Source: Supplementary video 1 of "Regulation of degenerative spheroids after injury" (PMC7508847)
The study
The authors grow sympathetic neurons from newborn mice in microfluidic devices that separate cell bodies from axons, remove the cell bodies by aspiration (the injury), and study the swellings, called spheroids, on the severed axons.

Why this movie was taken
It tests the state of the axonal membrane after injury. A 3 kDa fluorescent dextran (red) is put in the medium from 20 min after injury, a delay meant to let the original cut re-seal. The dye labels the fluid, not the axon: a region that excludes it looks black against red, and a region it can enter looks red. Single panel, live confocal imaging; no drug or mutation is mentioned for this movie, so the axon is presumably wild-type. The printed clock reads 40 min post-injury plus elapsed time, from 0 to 53 min. Yellow open arrows and a white filled arrowhead, drawn by the authors, point to spheroids they follow. Scale bar 10 µm.

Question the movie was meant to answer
How do the axon and its spheroids look over this period, and is the dextran kept out of them or not, where and when?

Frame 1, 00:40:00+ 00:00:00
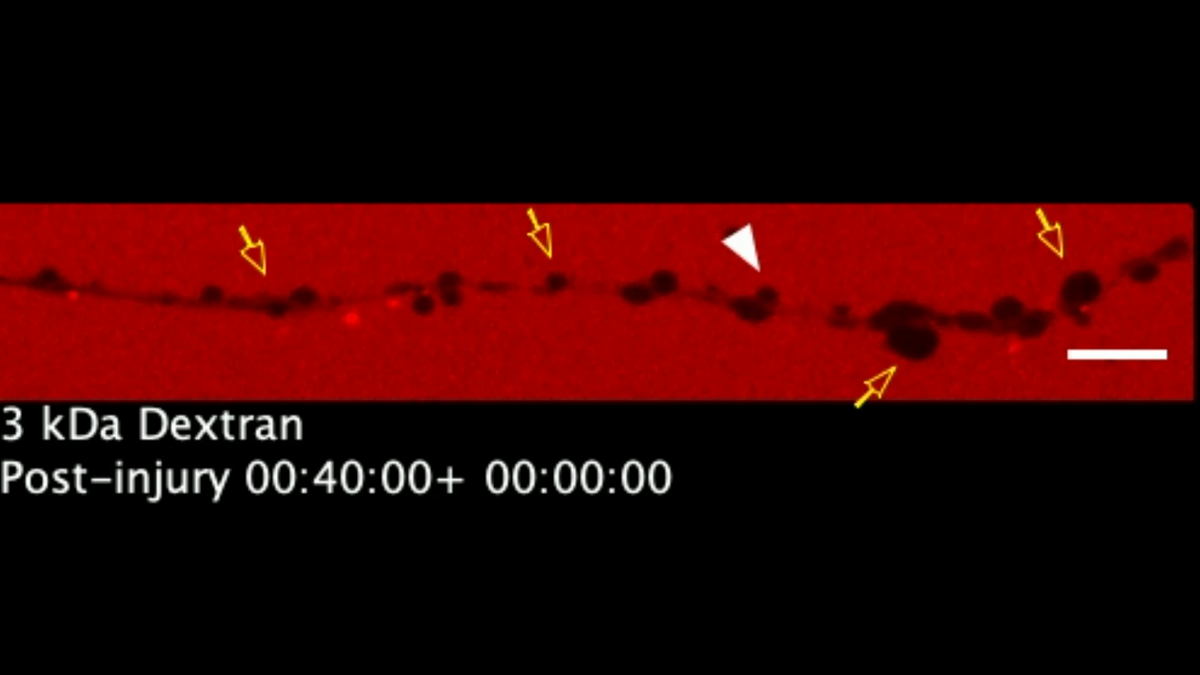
These are sympathetic axons, or possibly a single one, cut off from their cell bodies 40 minutes ago. An axon depends on its soma for proteins such as the short-lived NAD-synthesising enzyme NMNAT2. In cut sensory axons, SARM1 consumes NAD once NMNAT2 falls [PMC5063586], and loss of ATP, mitochondrial failure, calcium influx and loss of the membrane barrier follow in that order, typically over hours [PMC8612704]. Forty minutes is early for that sequence, and nothing here reports whether it has begun. Spheroids form where the axon's ion balance or cytoskeleton fails locally, probably through osmotic swelling, cytoskeletal breakdown and stalled cargo.

The axon is already beaded: rounded spheroids, from about 2 µm to roughly 5 µm across, bulge from one side or sit in line along thin connecting shafts. It is still continuous enough to trace across the field.

The dextran tests whether the membrane is a barrier. At 3 kDa it should not cross an intact bilayer, but could pass through a rupture or a large pore. All the marked spheroids exclude it now, so their membranes are closed to it, and swelling has come before any detectable leak. In cut sensory axons too, swellings first exclude 3 kDa dextran [PMC8612704]. The shafts look less dark, probably because they are thinner than the optical section and not because dye has entered. A few bright puncta beside the axon could be endocytosed dextran or dye stuck to debris.

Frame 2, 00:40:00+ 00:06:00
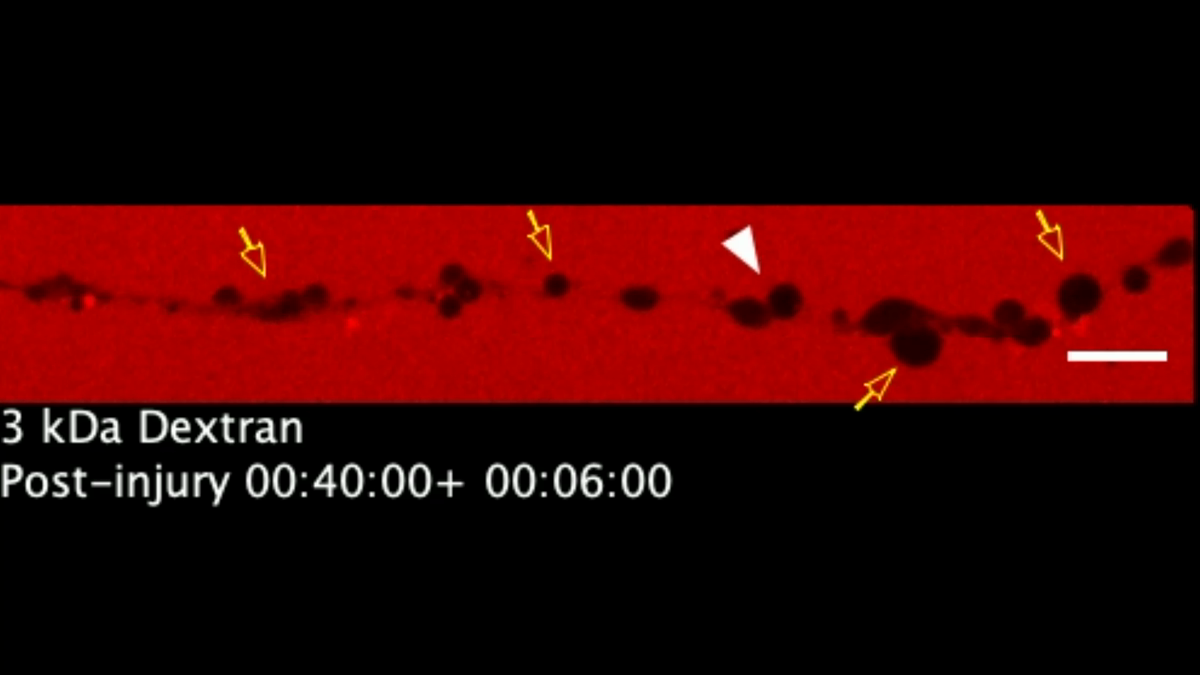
The axon keeps remodelling into spheroids while its larger compartments still shut out dextran. At the white arrowhead, the small bud beside the oval spheroid has grown from about 2 µm to 3.5 µm across in six minutes and become nearly spherical, roughly a fourfold gain in volume if it is a sphere, though a focus shift could exaggerate this. Over the same gap the round member of the pair just to the left, a little over 2 µm across, disappears. The authors describe the arrowhead spheroid as one that moves and merges into a bigger one. Fusion of the two bodies would explain most of the added volume and would supply membrane as well, but no intermediate step is seen. The alternatives are ions and water entering through channels or small pores, or axoplasm squeezed in from the neighbouring shaft, which now looks fainter. The spheroid remains dark, so it did not fill through a dextran-sized hole.

The middle arrowed spheroid also swells, from about 2.1 to 2.5 µm across, while staying sealed.

One tiny compartment has probably failed already. A dark nub about 1 µm wide lay below the rightmost arrowed spheroid, and a patch brighter than the medium now lies there. All the marked spheroids still exclude the dye.

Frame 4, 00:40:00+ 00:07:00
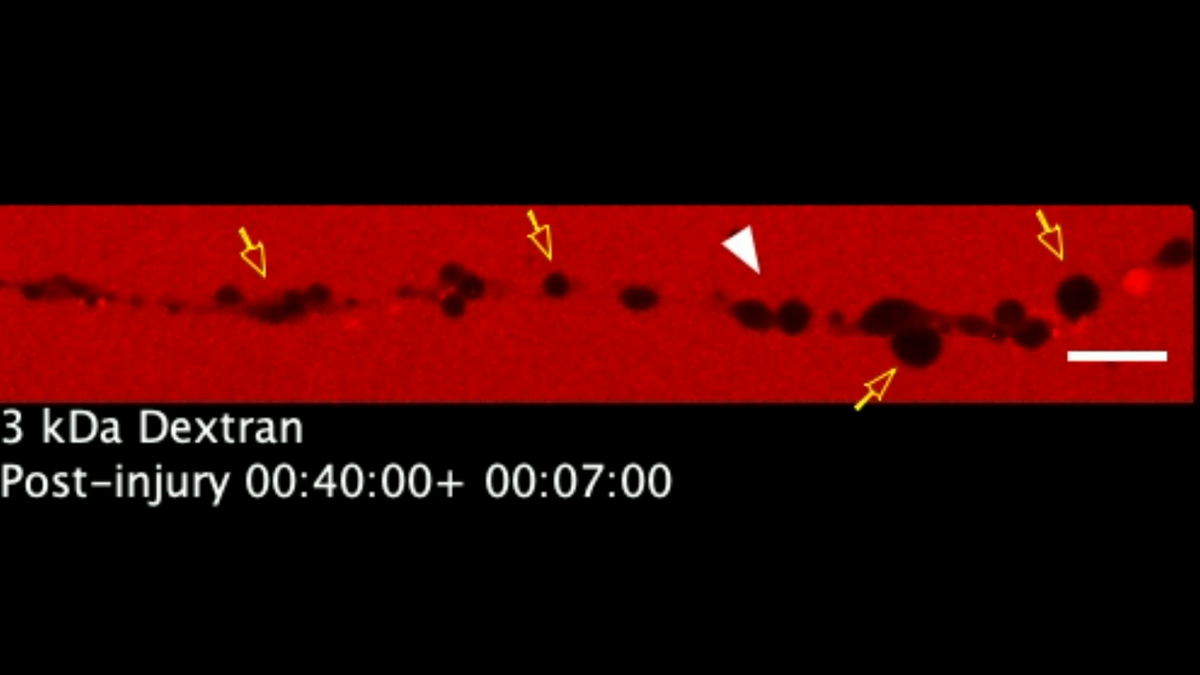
The first sizeable spheroid has lost its barrier to dextran. The unmarked sphere just beyond the rightmost arrowed spheroid, about 2.7 µm across, excluded the dye at 6:00, was filled by 6:30 and is brighter still at 7:00. A 3 kDa dextran diffuses across such a body in well under a second, so entry was limited by the membrane and not by the interior. By a rough diffusion estimate, openings equivalent to a single hole about ten nanometres across would be enough to fill it in half a minute, though a wider tear would do so too. It stays round and about the same size, so it did not burst apart. Because its interior now outshines the medium, the dye has probably bound to exposed proteins or membranes as well as equilibrating.

The failure is local: spheroids on either side stay dark, including the larger arrowed one, so size alone does not decide when a membrane opens. The thin shafts between them may be sealed or too constricted to pass dye.

The white-arrowhead spheroid has shifted into line beside its oval neighbour without further clear growth and still excludes dextran.

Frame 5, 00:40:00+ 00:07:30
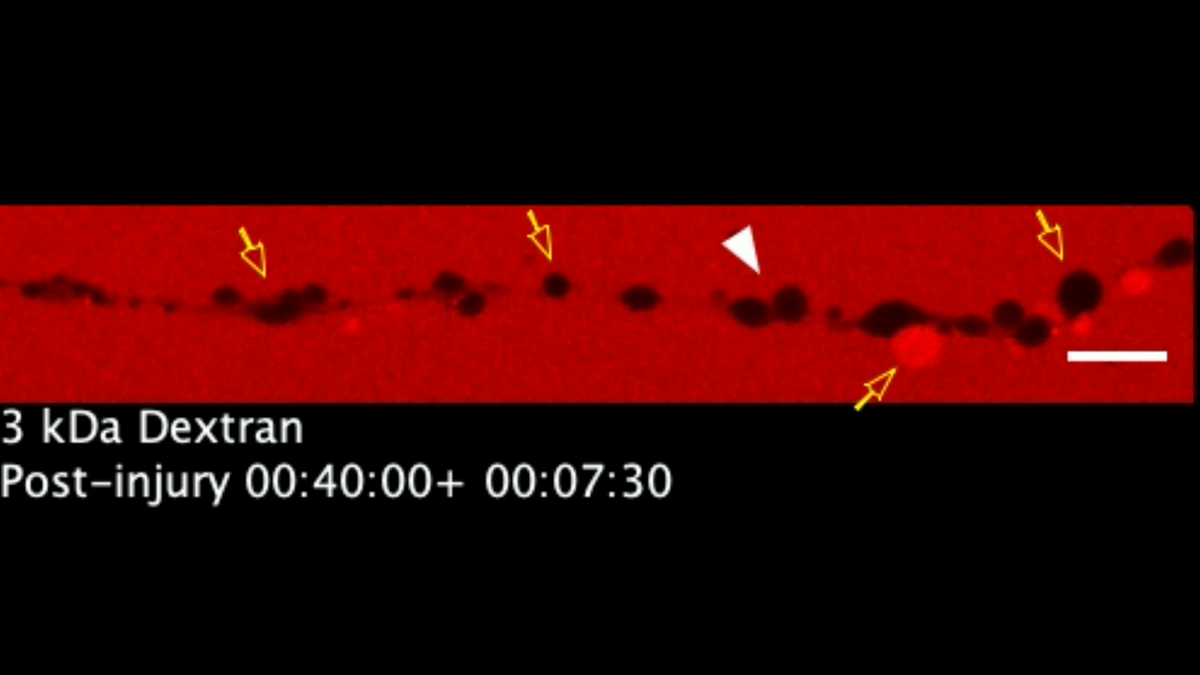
Another spheroid has lost its barrier, this time the arrowed one hanging below the shaft and one of the largest here, about 5 µm across. It excluded dextran at 7:00, and 30 seconds later it is filled and brighter than the medium, so the dye probably binds to its contents too. It keeps its size and round outline, so the membrane became permeable without the body collapsing.

By a rough diffusion estimate, openings equivalent to one hole tens of nanometres across could fill this volume in 30 seconds, so a wide tear is possible but not required. Swelling tension or calcium-driven membrane damage could open them.

The oval body touching it stays dark, so dextran is not passing freely between them. Their connection may be narrow or sealed, or they may merely overlap.

The white-arrowhead spheroid becomes very slightly paler, which may be the start of a leak. The small bright patch below the rightmost arrowed spheroid brightens further, as a tiny leaky swelling or stained debris would. The other marked spheroids still exclude dye.

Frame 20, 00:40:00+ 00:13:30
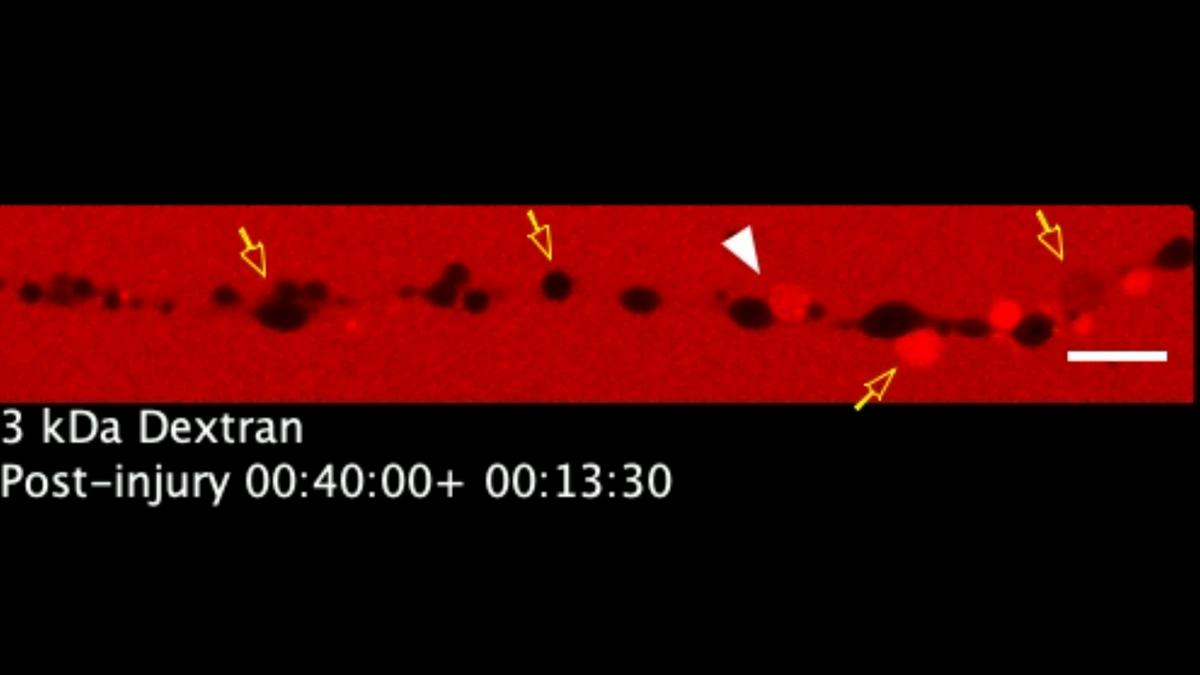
Membrane failure now spreads to three more spheroids, but at two speeds. The rightmost arrowed spheroid fills gradually from about 8:00 and is almost at medium level by 13:30. The white-arrowhead spheroid fills over about three and a half minutes, then becomes brighter than the medium. Their neighbours stay dark, so this is not focus drift. By a rough diffusion estimate, filling the rightmost spheroid this slowly needs only one or a few nanometre-scale pores. By contrast, the smaller sphere of the nearby pair is dark at 13:00 and brighter than the medium at 13:30, so it probably opened more widely.

The arrowhead spheroid passes the medium's level without pausing, so dye probably binds its contents while it is still entering. As that spheroid begins to leak, a bud just over 1 µm across moves about 2 µm from the neighbouring shaft and comes to rest against it by about 8:30, probably drawn along a retracting shaft. It stays dark.

Each touching neighbour still excludes dextran, as does a small nub at the rightmost spheroid's base, so the compartments fail individually. Spheroid growth continues without a dextran-sized leak: the arrowed cluster's lower body has swollen and rounded, and the middle arrowed spheroid has widened from 2.6 to 3.1 µm, while both remain sealed.

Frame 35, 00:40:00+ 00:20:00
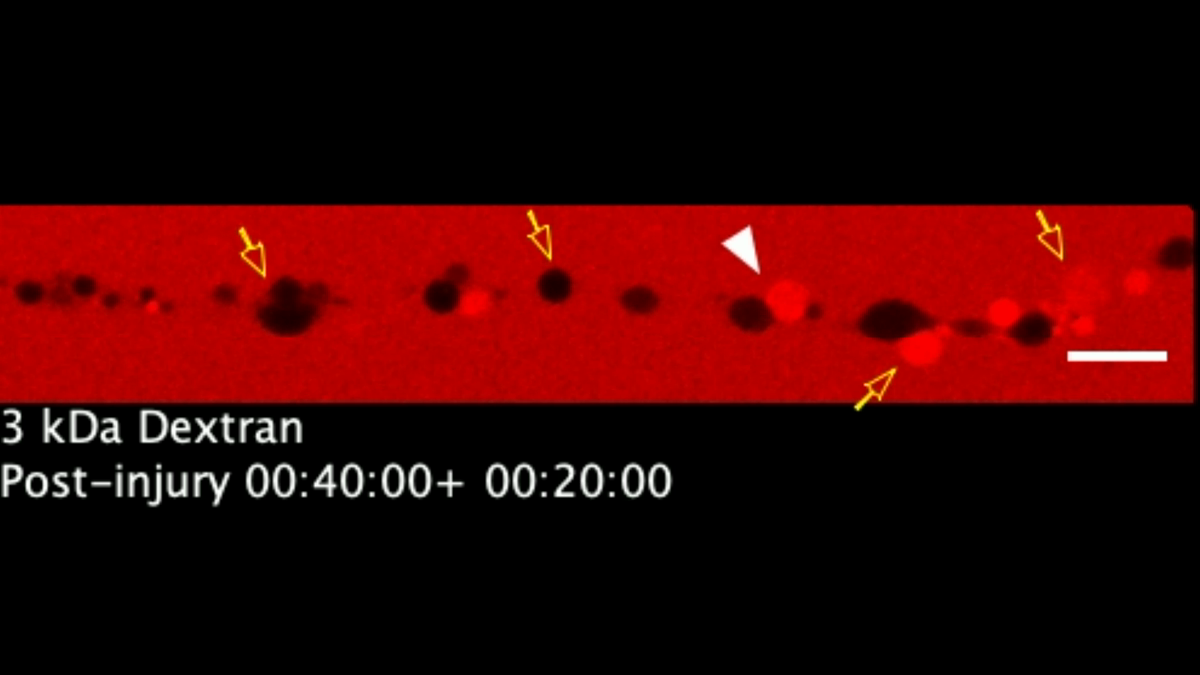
Membrane failure reaches the cluster of three just left of the middle arrowed spheroid, again one compartment at a time. Its right-hand member, about 2.6 µm across, excludes dextran at 18:30 but is filled and brighter than the medium 30 seconds later, without bursting. Its larger neighbour stays sealed while rounding from a tapered swelling into a sphere, probably as its membrane is tensed by water entry or axoplasm drawn from the shaft, which fades beside it. The third member darkens the medium less by 20:00, through either a slow leak or a shift out of focus. A short bead of shaft beside the lower arrowed spheroid also fills, abruptly, at about 15:00, so shafts can lose their barrier as well.

The slowly leaking rightmost spheroid matches the medium by about 15:30 and then rises above it without a pause. Entry and probable binding therefore overlap and cannot be separated into two steps here. The nub at its base loses its dark interior by about 20:00. The lower arrowed spheroid, filled since 7:30, has narrowed from about 5.0 to 4.5 µm, so leaky spheroids can shrink slowly afterwards.

The middle arrowed spheroid, now about 3.4 µm across, and the arrowed cluster's large lower body still exclude dye, so time since injury alone does not set when a membrane opens.

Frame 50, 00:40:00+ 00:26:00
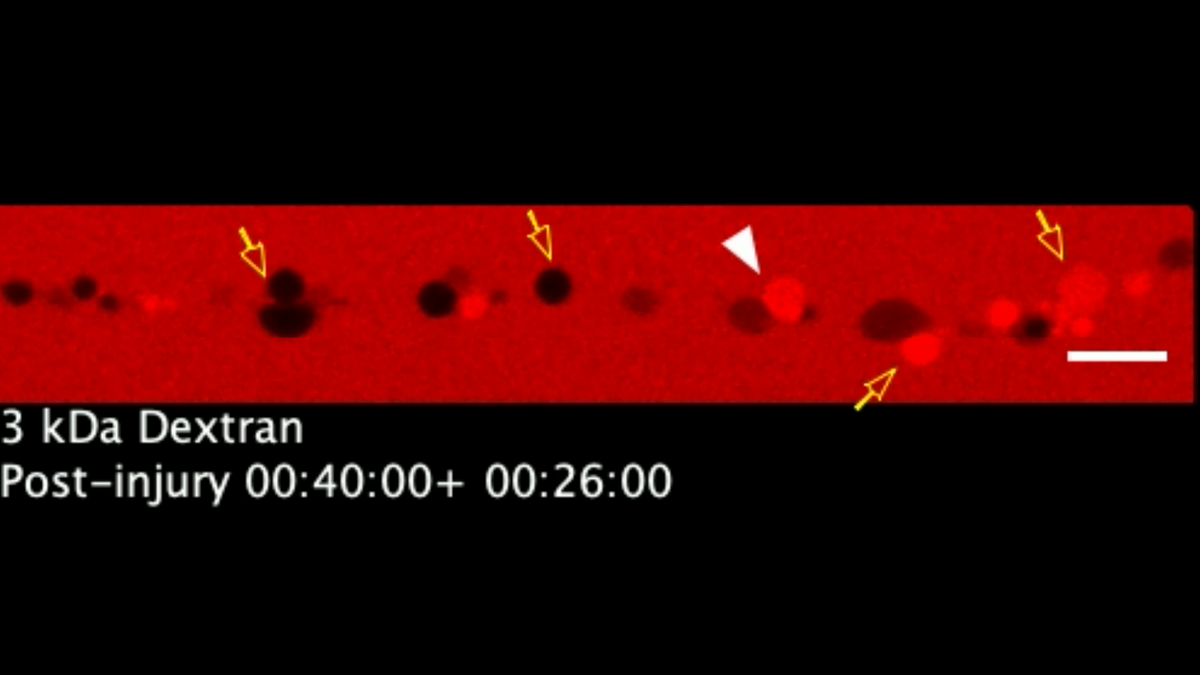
Two modes of barrier loss now run side by side. At the far left, a sphere just over 1 µm wide and its fainter small neighbour both exclude dextran at 24:00 and are filled by 25:00. They may share a lumen or have failed separately within that minute, so compartments do not always open visibly one at a time.

A slow leak begins almost together in several separated bodies. The isolated sphere right of the middle arrow and the oval beside the arrowhead spheroid lighten from about 20:00, and the large oval and the body at the axon's far right end follow by 21:30. A brief focus change near 22:00 pales many small bodies, but most of that recovers within two minutes while these four keep lightening. The middle arrowed spheroid and the arrowed cluster stay dark, so small pores are probably admitting dye. The shared onset suggests a common trigger, or dye reaching them along a connected axon interior, though neither is shown.

The dark partner in the pair near the rightmost arrow contracts from about 3.6 to 2.7 µm with a paler rim, so it may be shrinking or may be two overlapping compartments, one leaky. In the arrowed cluster, the upper body rounds into a distinct, sealed sphere as small side swellings fade, either by giving up axoplasm or by leaking. The middle arrowed spheroid swells to 3.7 µm, still sealed.

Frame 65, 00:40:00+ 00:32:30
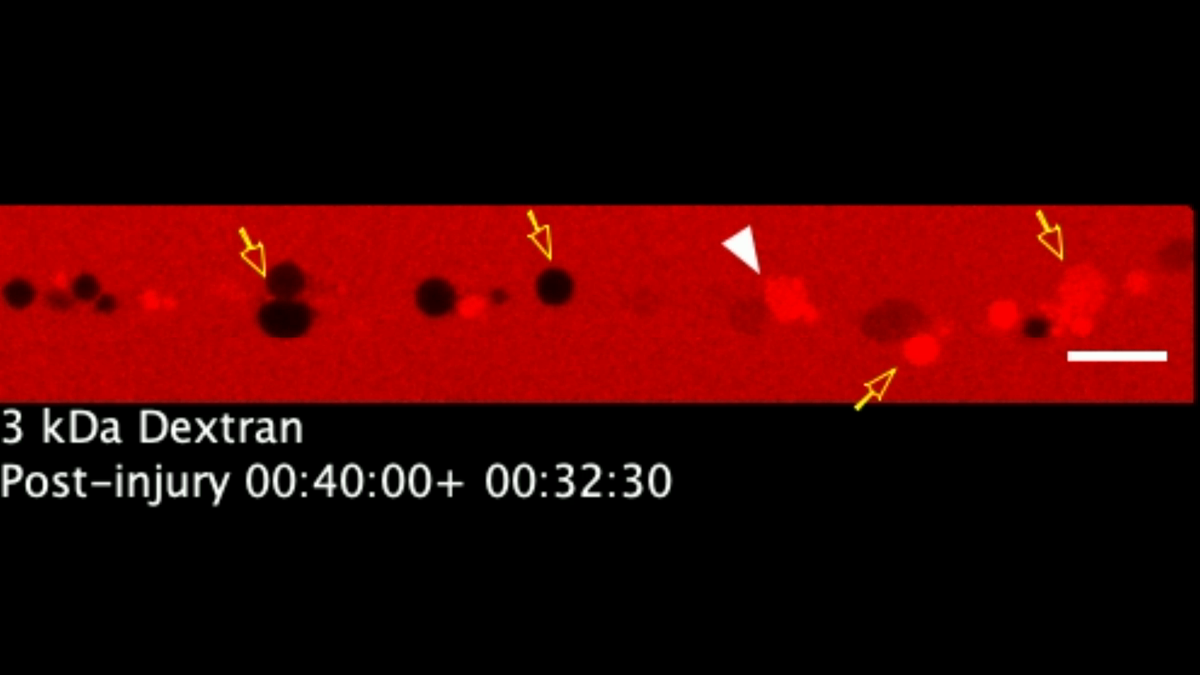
Both kinds of barrier loss continue. The small bud attached to the arrowhead spheroid, just over 1 µm across, excludes dextran at 29:30 but is filled and brighter than the medium by 30:30. It had stayed dark beside a leaky neighbour for many minutes, so contact alone does not admit dye. Its own membrane probably opened, or a sealed neck between the two gave way.

The slow leaks advance without rupture. The oval on the arrowhead spheroid's other side fades almost to the level of the medium, yet its faint outline keeps its size, which favours dye entry over shrinkage. The isolated sphere nearly vanishes, and the body at the far right end pales in parallel. The large oval lags only modestly: it takes about eight minutes to half fill against five or six for the isolated sphere, despite several times the volume. That is closer to what pores scattered at similar density over each membrane would give than to the same few pores in each.

The upper body of the arrowed cluster, until now fully dark, begins to lighten at about 31:00. The middle arrowed spheroid, swollen to 3.8 µm, and the cluster's lower body remain dark, so neither growth nor more than an hour since injury guarantees failure. The lower arrowed spheroid has narrowed further, to about 4 µm.

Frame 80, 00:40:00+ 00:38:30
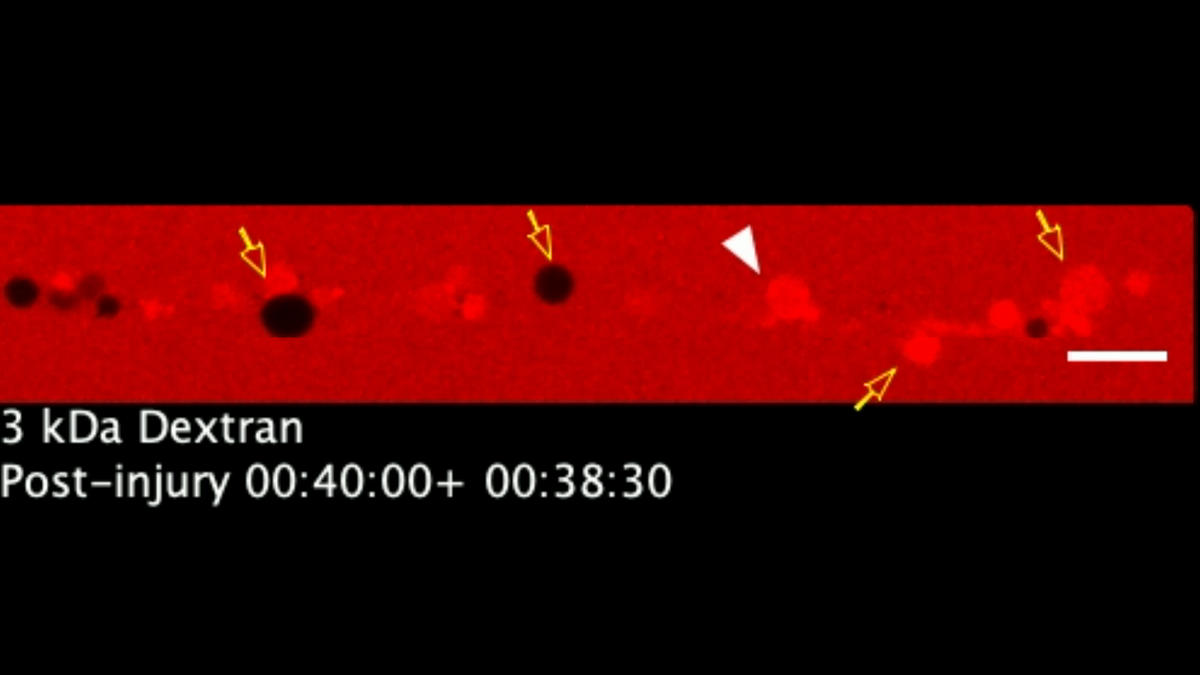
Two of the largest sealed spheroids now lose their barrier abruptly, and both leaked slightly first. The arrowed cluster's upper body, about 4 µm across, has lightened since about 31:00, is roughly a quarter filled at 36:00 and is brighter than the medium 30 seconds later. The similar sphere left of the middle arrow lightens faintly to 36:30, is about half filled at 37:00 and full at 37:30. Slow and abrupt entry may therefore be stages of one process, with small pores preceding a larger opening. The second sphere also leaves an irregular, poorly bounded patch, so it probably collapsed or tore, unlike earlier failures that kept their shape.

The large oval finishes its slow equilibration and vanishes against the medium. The shaft running from it toward the rightmost spheroids becomes brighter than the medium, as do the arrowed cluster's side swellings, so these had probably leaked and not merely emptied. At the far left, a sphere about 2.3 µm across lightens gradually from about 37:00.

The cluster's lower body rounds up as its side taper retracts and still excludes dye. The middle arrowed spheroid, now about 4 µm across, has almost stopped growing and just begins to lighten.

